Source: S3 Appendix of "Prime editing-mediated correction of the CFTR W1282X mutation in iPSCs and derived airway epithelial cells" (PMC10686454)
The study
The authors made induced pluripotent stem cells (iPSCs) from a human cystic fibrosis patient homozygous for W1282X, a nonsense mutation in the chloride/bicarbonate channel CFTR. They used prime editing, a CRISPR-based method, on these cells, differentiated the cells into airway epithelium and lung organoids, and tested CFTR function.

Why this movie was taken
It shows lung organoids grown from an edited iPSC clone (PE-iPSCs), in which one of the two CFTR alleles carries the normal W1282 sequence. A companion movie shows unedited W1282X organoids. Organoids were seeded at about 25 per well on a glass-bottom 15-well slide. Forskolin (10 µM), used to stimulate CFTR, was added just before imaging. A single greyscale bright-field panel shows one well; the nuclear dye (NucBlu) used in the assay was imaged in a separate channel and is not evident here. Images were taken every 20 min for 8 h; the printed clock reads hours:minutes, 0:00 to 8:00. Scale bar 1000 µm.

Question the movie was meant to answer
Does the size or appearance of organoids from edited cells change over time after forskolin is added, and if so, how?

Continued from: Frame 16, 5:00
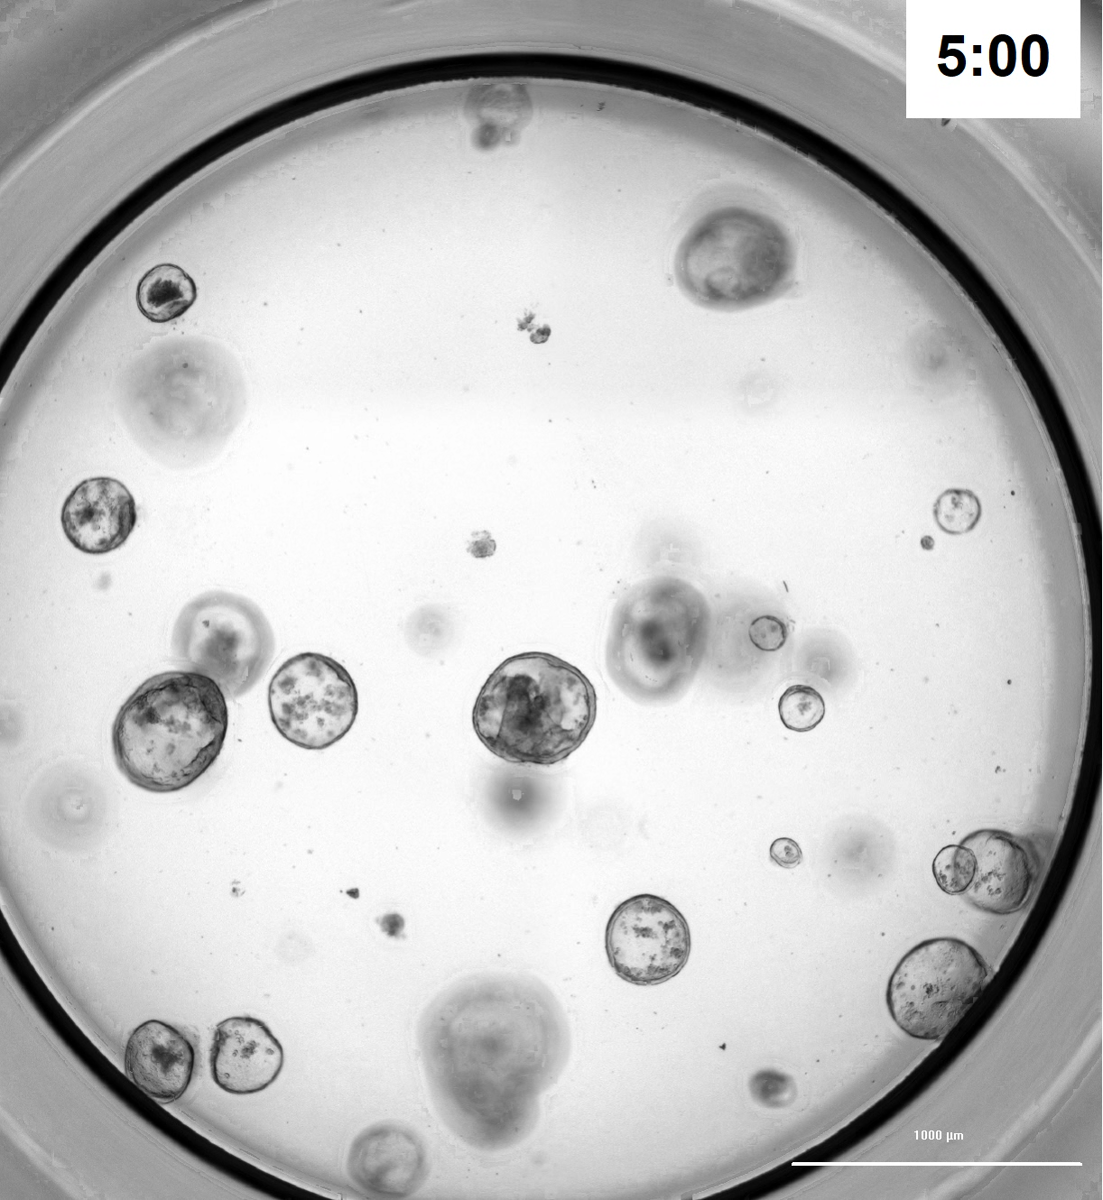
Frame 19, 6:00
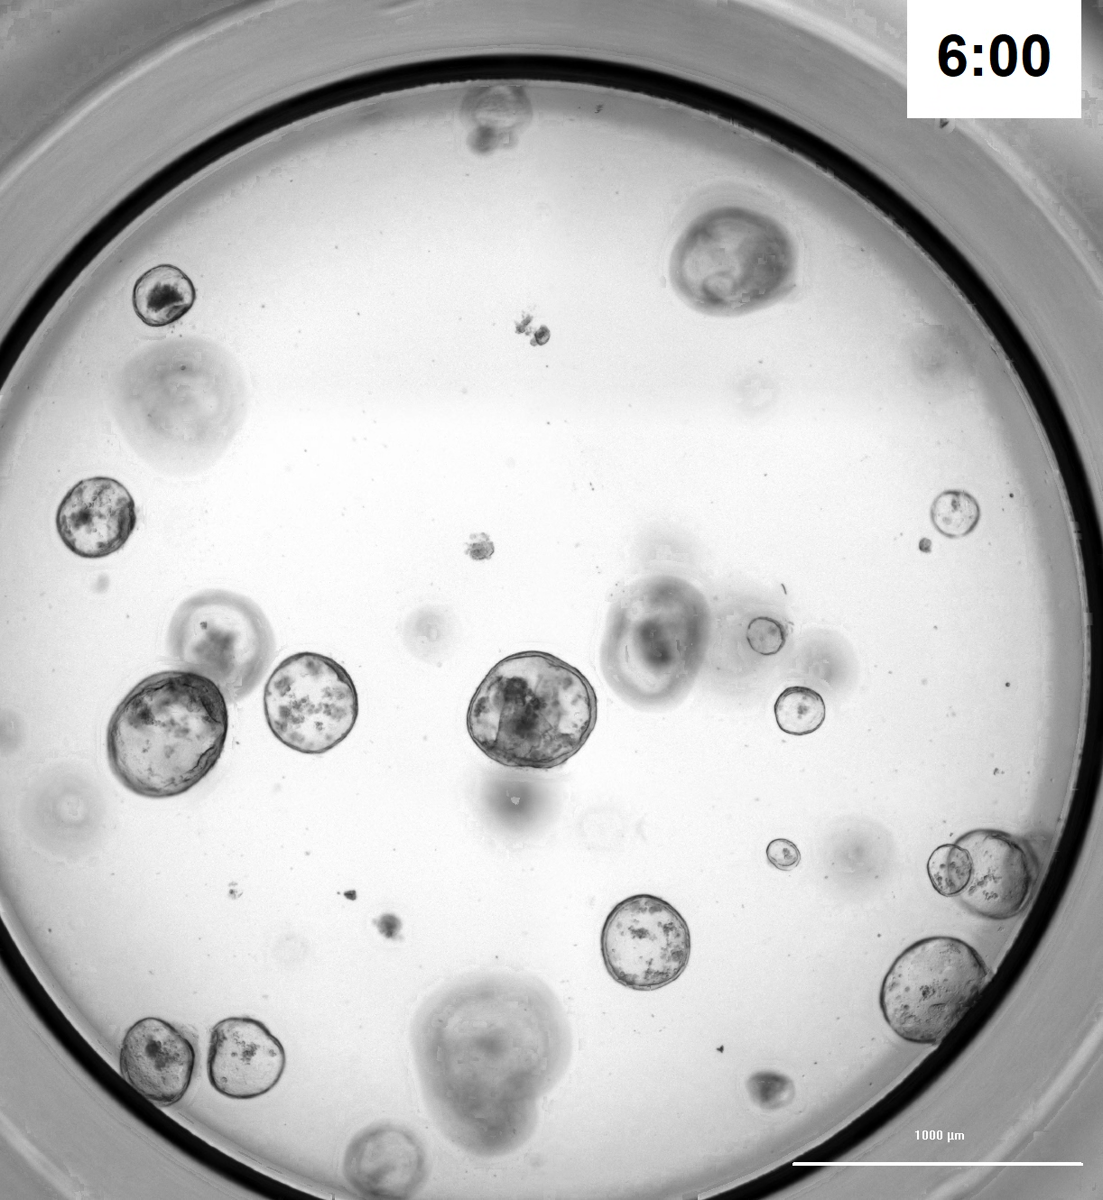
The edited organoids are still secreting more fluid than they lose, six hours after forskolin. The central organoid, its open neighbour and the large folded one widen by about another 4.5-5% each, or 14-16% in volume if spherical, so the gentle fall in fractional gain continues.

The central organoid has widened by roughly 35-40% since the start, somewhat less in the other direction, which makes its outline area about 1.8 times larger. Cells are unlikely to divide fast enough to supply that much epithelium in six hours. Its rim has thinned from about 37 to 18 µm, close to what the same tissue spread over that area would give, so the cells have probably flattened while folds opened. The large folded organoid still shows a crinkled inner contour, suggesting that slack remains, and no wall visibly ruptures.

The small thin-walled organoids no longer keep step with each other: one near the right side widens by about 7%, while the thinnest-walled one nearer the rim gains only 3-4%. Secretion or leak probably differs between organoids. The dark-cored organoid near the upper-left rim expands while its core stays the same size, again favouring luminal fluid over growth of the contents.

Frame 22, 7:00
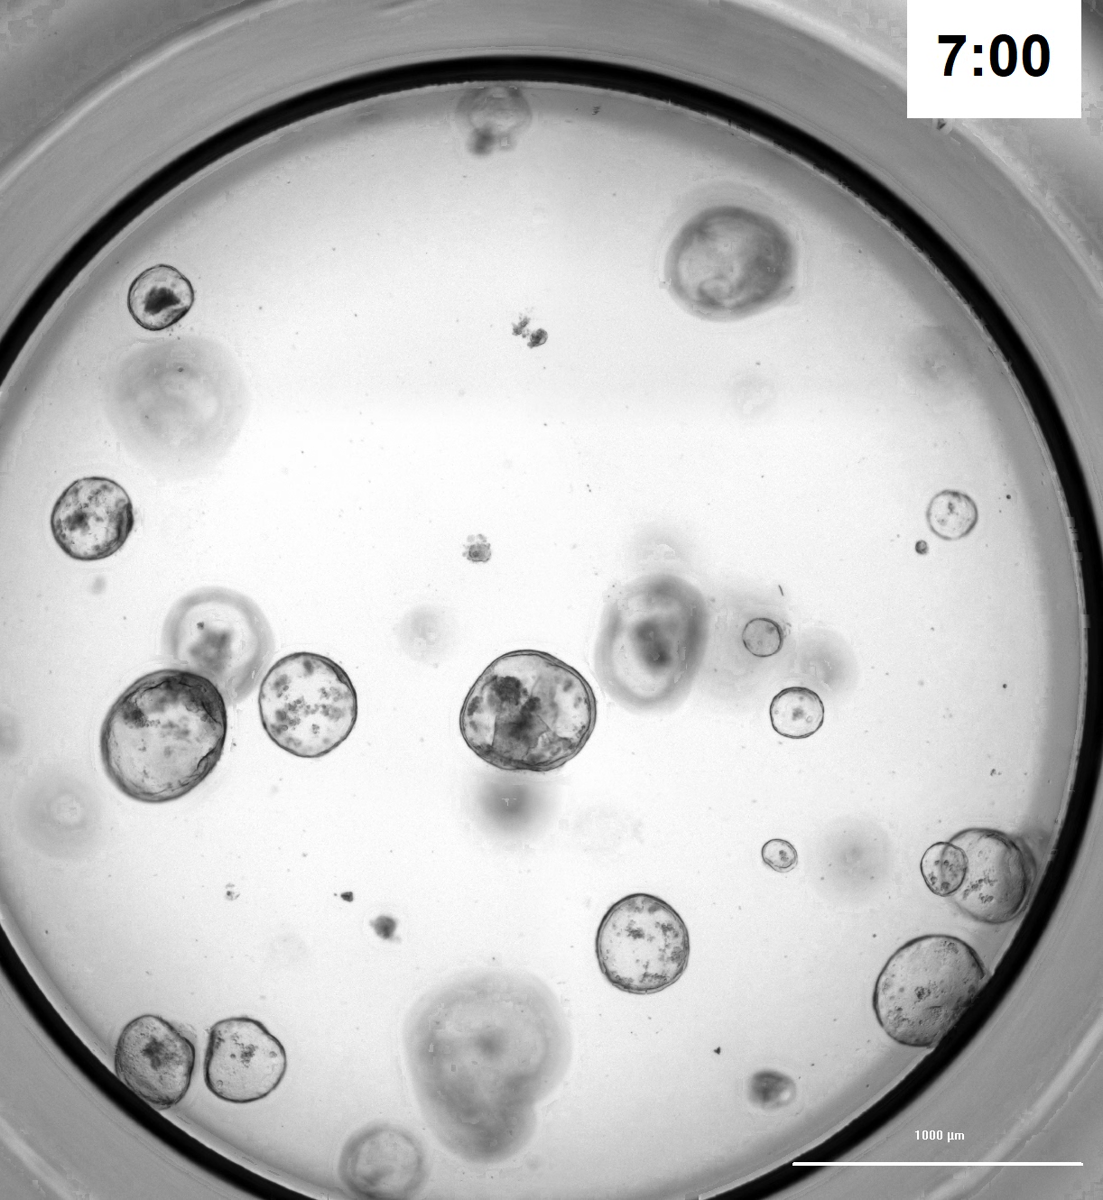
The edited organoids are still gaining fluid seven hours after forskolin, without visible rupture or collapse. The central organoid, its open neighbour and the large folded one each widen by about 4-5%, or 12-15% in volume if spherical. The central wall still moves outward by roughly 10 µm an hour, which equals net secretion of about 1 µL per cm² of outline per hour, so its smaller percentage mostly reflects a larger starting volume. In the open organoid the wall has slowed from nearly 10 to about 7 µm an hour, so net secretion per area is easing in some organoids. Rising pressure and leak through a stretched wall could do this, as could fading CFTR activity.

In the central organoid the inner mass now looks looser, with a dark upper clump more distinct from a paler sheet below, whose straight edges look taut. Expansion may be pulling apart material attached to the wall, or hydrating mucus, which weakens my earlier view of the mass as cohesive. The folded organoid's crinkled contour persists, and the lower-left organoid's shoulder notch is clearer, so parts of their walls still resist rounding.

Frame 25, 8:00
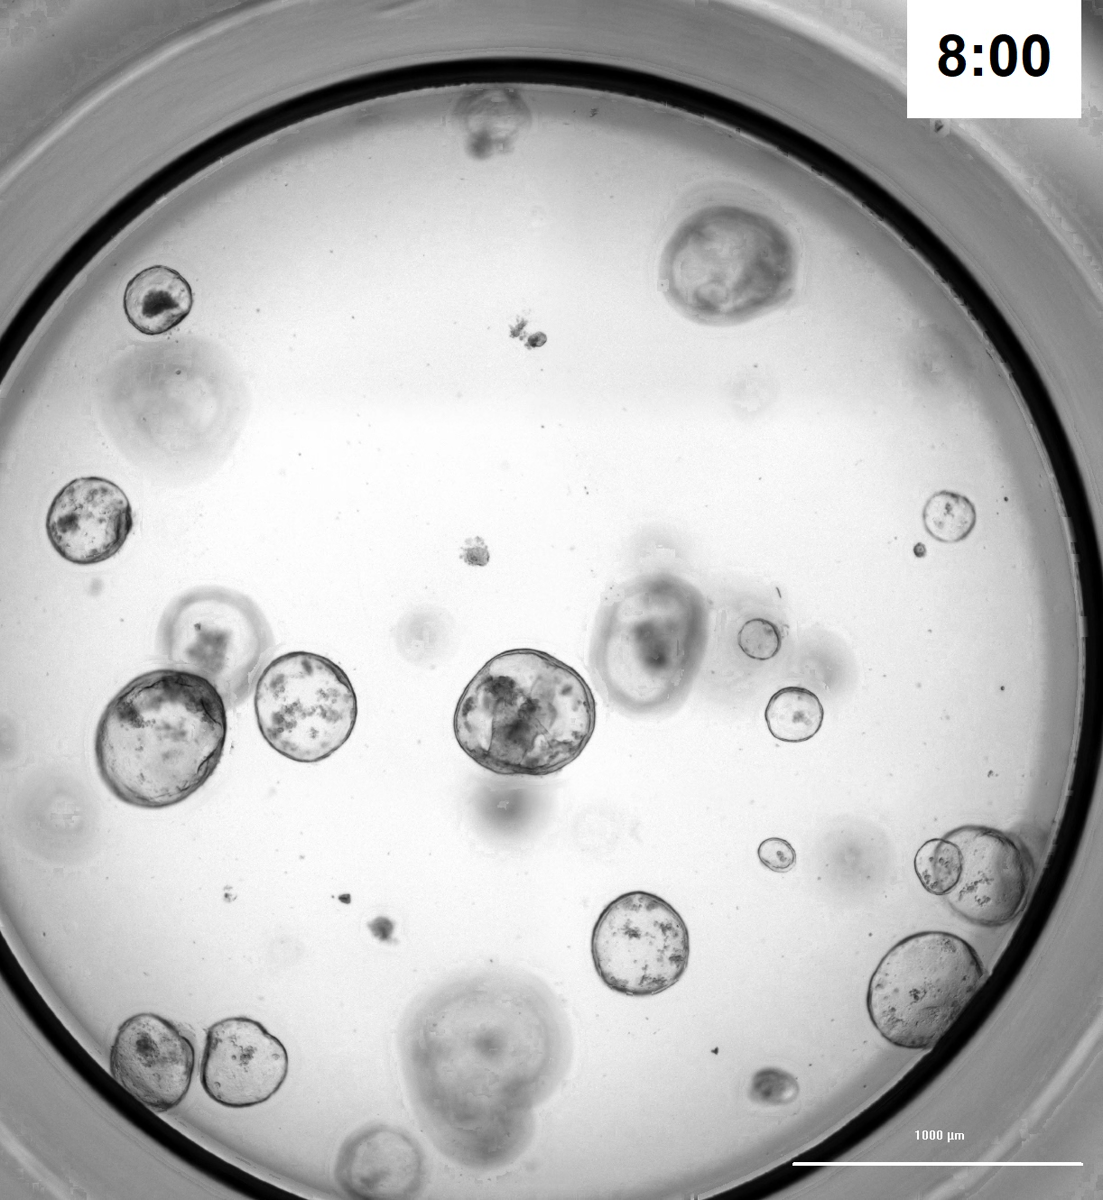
The edited organoids are still swelling at eight hours, so net secretion outlasts the film, with no visible plateau, rupture or collapse. The central organoid, its open neighbour and the large folded one each widen by about 4%, or 12-13% in volume if spherical. The central wall moves out by another 9 µm; across the sharp organoids the advance is some 15% slower than in the third hour, a modest decline in net secretion per area.

Over the whole film the central organoid widens by roughly half and about triples its estimated volume. Its rim has thinned from about 37 to 15 µm, which nearly matches the doubled outline area, so flattening probably supplied most of the new surface, although the folded organoid's creases and the lower-left organoid's notch remain. The solid fragments stay the same size, and the clumps in the open organoid spread without clearly enlarging, so luminal fluid remains the best explanation.

Sustained swelling fits one corrected allele supplying useful CFTR. In the companion movie of unedited organoids, eight that can be outlined keep diameters within about 7% of their start, so the response depends on the edited line. Those organoids also darken and several turn ragged, so they are not a healthy match. Separating CFTR from other cAMP-responsive transport or spontaneous growth still requires a CFTR inhibitor and forskolin-free controls.

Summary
Forskolin raises cAMP, which leads PKA to phosphorylate CFTR. The open channel passes chloride and bicarbonate into the lumen, water follows, and the epithelial wall is pushed outward. The film shows the swelling; the ion transport behind it is inferred.

At 0:00 many edited organoids are dense or folded. Outlines barely change for 20 minutes, then the hourly gain in diameter rises from about 3% in the first hour to nearly 7% in the second, and pale luminal space opens around the contents. Filling continues without visible rupture or sustained collapse, so the epithelium retains fluid, probably behind intact tight junctions. The hourly gain eases to about 4% by 8:00. The central organoid widens from about 315 to 490 µm, slightly less in height, which roughly triples its estimated volume. Its wall moves out about 9 µm per hour on average, so secretion still exceeds absorption and leakage at the end.

The wall thins as it stretches, from about 37 to 15 µm in the central organoid, so cell flattening, with some unfolding, probably supplied most of the extra area. Luminal clumps spread without obvious growth, and cell fragments did not enlarge, which argues against proliferation or a magnification change.

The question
Yes: most clearly visible organoids from edited cells enlarge after forskolin, typically by about 1.4-1.7-fold in diameter over 8 h (around 1.5-fold in most). They also become rounder, smoother, thinner-walled and clearer inside. For this well, the movie answers the question clearly. Comparing 0:00 with 8:00 shows the size of the change, and 2:00, 4:00 and 6:00 show that it is gradual, with no plateau.

The cause is only partly answered. In the companion movie, eight unedited organoids with clear outlines end at 0.93-1.05 times their starting diameter, so swelling goes with the edited line. Gene-corrected lung organoids from another CF genotype also swell while their uncorrected counterparts hardly do [PMC8666609]. The unedited organoids darken and several become ragged, so poor health could add to the difference, and neither film contains forskolin-free wells or CFTR inhibitor. Blurred organoids cannot be measured reliably, and bright-field outlines give only estimated volumes.

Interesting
1. Small and large organoids reach similar fractional expansion, roughly 1.5-fold, although equal secretion per outline area should enlarge small ones proportionally more. Large organoids may hold extra folded epithelium, or small walls may be thinner or contain less CFTR. One very small organoid hardly grows for two hours, then opens a lumen and swells, so starting geometry may set the delay. I am fairly sure of the trend, but not its cause. Three-dimensional imaging with CFTR staining and measured wall area would test this.

2. A compact, dark body near the lower-right rim changes shape and sharpens without enlarging, yet a small pale pocket appears inside it from about 4:00. It may have a tiny or separate lumen, few polarised cells, or little CFTR. Confidence is low because focus and orientation change. Viability dye, apical and tight-junction markers, and genotyping of picked organoids would distinguish these.

3. Luminal contents respond differently: clumps scatter in the open organoid, while the upper-left organoid keeps a compact core of constant size. This might reflect cohesive mucus versus shed or attached cells. The difference is clear, but the composition is unknown. Staining for MUC5AC, MUC5B, nuclei and cell death, plus mucolytic treatment, could identify the material.

